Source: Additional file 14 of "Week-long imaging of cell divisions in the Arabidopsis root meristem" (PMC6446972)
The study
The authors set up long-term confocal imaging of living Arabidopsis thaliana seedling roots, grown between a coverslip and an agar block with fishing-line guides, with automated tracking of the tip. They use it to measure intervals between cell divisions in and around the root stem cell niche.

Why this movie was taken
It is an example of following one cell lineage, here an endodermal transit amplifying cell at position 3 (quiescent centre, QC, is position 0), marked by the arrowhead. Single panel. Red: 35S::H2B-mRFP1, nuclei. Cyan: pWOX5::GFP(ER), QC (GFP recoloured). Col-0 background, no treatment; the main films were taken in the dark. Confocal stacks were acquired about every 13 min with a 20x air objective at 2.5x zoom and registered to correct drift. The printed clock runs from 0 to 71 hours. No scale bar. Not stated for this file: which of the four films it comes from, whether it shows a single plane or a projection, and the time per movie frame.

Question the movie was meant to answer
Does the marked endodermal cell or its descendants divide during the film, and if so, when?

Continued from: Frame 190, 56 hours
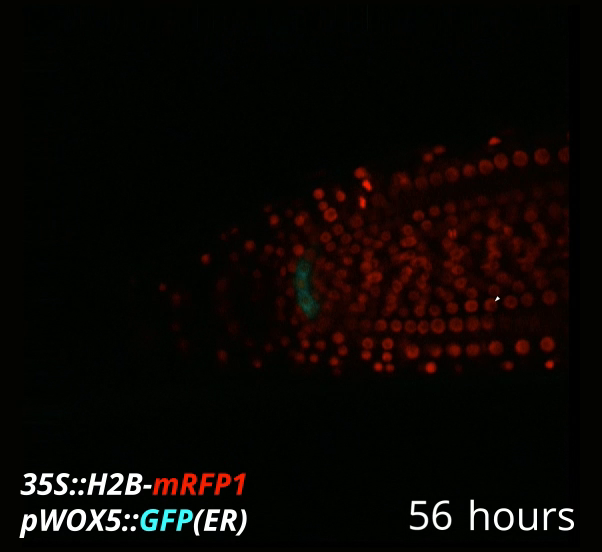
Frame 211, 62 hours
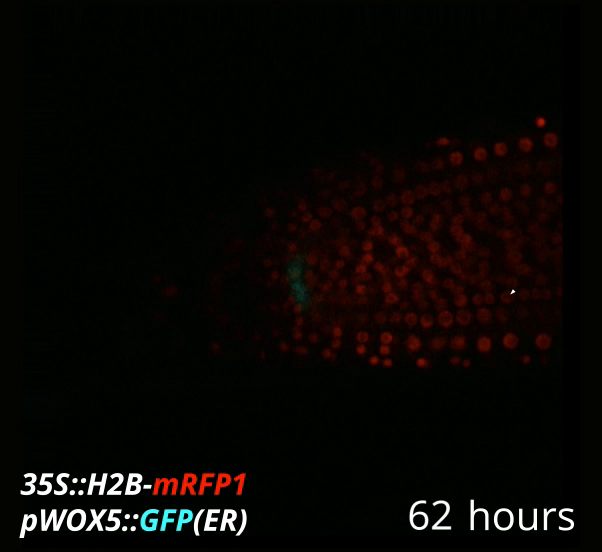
The marked endodermal cell is now flanked by divisions on both sides but stays in interphase itself. It keeps one round nucleus, so its second measurable cycle exceeds about 20 hours. The adjoining shootward cell shows condensed, irregular chromatin at 58 hours, then two plates, and small, close-set nuclei lie there by 59. If it was born at the division near 37 to 38 hours, it cycled for about 20 to 21. On the QC side, the neighbouring cell shows two parallel anaphase plates at 61 hours and small paired nuclei by 62. This is probably the marked cell's own sister, born near 42 hours, giving a cycle of about 19. Here the QC-side sister is the faster one, the reverse of the previous pair, so distance from the QC alone does not set cycle length. The shootward-first order has broken down too.

Opposite, the two outer cells condensed at 56 hours yield small, round nuclei by 57 to 58. Other outer and stele cells show paired chromatin masses at 57. pWOX5 remains active; both reporters dim by 62, favouring an optical cause.

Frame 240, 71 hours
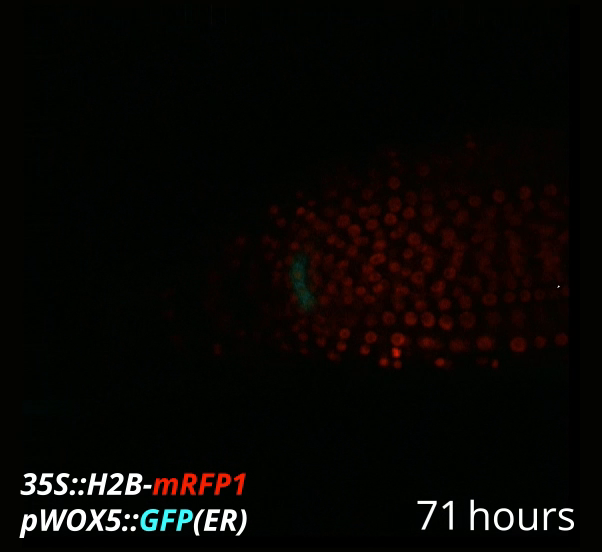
The marked endodermal cell completes its second measurable cycle. Its single round nucleus condenses into a compact plate across the file at 63 hours. By the next imaging interval two small, narrow chromatin masses lie along the file, one under each tracking mark, and they round into small nuclei by 64. The figures are dim but follow the same course as the two earlier divisions, so this is another transverse division. Born near 42 hours, the cell cycled for about 21, against 22 to 23 before, and its probable sister divided about two hours earlier. Over 71 hours the lineage therefore divides at about 19.5, 42 and 63 hours. Just inside the file, a stele cell, possibly pericycle, also separates its chromatids at 64.

From 67 to 68 hours only the shootward daughter is followed. It is carried toward the edge of view, some 20% farther from the QC than at 62, as cells behind it divide and grow, and shows no further division.

An outer-file cell, probably epidermal, forms a transverse metaphase plate at 68 hours and leaves two small nuclei by 69. A stele cell also has condensed chromatin at 68 and divides by 69, and an outer cell nearer the QC has condensed chromatin at 71. pWOX5 stays active throughout.

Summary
The root meristem lengthens its cell files as cells shootward of the QC divide mostly across the file, while growth and new cells carry older ones away from it. H2B-mRFP1 shows chromatin slowly becoming mottled, then a plate and two small nuclei, usually within about an hour.

The marked endodermal cell, three nuclei from the QC, stayed in interphase until it divided at about 19.5 hours. Its followed daughter divided at 42 hours, and a descendant at 63, giving full cycles of roughly 22 to 23 and 21 hours. By 71 hours the shootward descendant lay about four times farther from the QC than at the start.

Probable columella initials divided between 4 and 5 hours, and ground-tissue and outer cells divided throughout, sometimes in clusters; stele divisions became visible mainly once the optical section moved from the ground tissue into the stele, around 28 to 34 hours. pWOX5 stayed active beside the root cap, with no clear QC division, so the niche kept its organisation while the surrounding files proliferated.

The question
Yes: the marked cell and its descendants divide three times along the followed lineage, and the movie shows all three mitoses, the third dimly.

At 19 hours the cell's nucleus condenses to a plate; parallel chromatin plates follow at 19.5, and the 20-hour frame shows two marked daughters. In the second division, one nucleus at 40 hours becomes mottled, then a metaphase plate, and two nuclei stand in its place at 42. In the third, a compact plate at 63 hours gives two small masses along the file within one imaging interval. The QC-side sisters divide as well: the first daughter's probable sister at about 47 hours and the second's at 61. No further division of the followed cell appears by 71 hours.

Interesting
First, probable sisters born together divide at different times. Those born at 19.5 hours cycle for about 22.5 hours (shootward) and 28 (QC side); those born at 42 cycle for about 21 (shootward) and 19 (QC side). Other work reports faster cycling away from the QC through a shorter G1 [PMC10760015], which fits the first pair but not the second. Unequal birth size could also matter. I am fairly sure of the times, less sure that adjacency always means sisterhood. Segmented cell volumes and an S-phase reporter across many sister pairs would test this.

Second, neighbouring cells divide in clusters, such as three probable cortex cells becoming six between 9.5 and 15 hours, and several in two adjoining files near 19 to 20. Within a file, shared ancestry is likely; across files, chance or a local cue is possible. The clustering is visible, its cause uncertain. Lineage-aware randomisation of division times could separate these.

Third, the lineage moves from the QC faster over time: its distance nearly doubles by 34 hours, then more than doubles by 71. Growth of all the cells behind it could compound. I am fairly sure of the trend, although the shootward daughter was always followed. Membrane-marked growth measurements along both daughters' paths would test this.

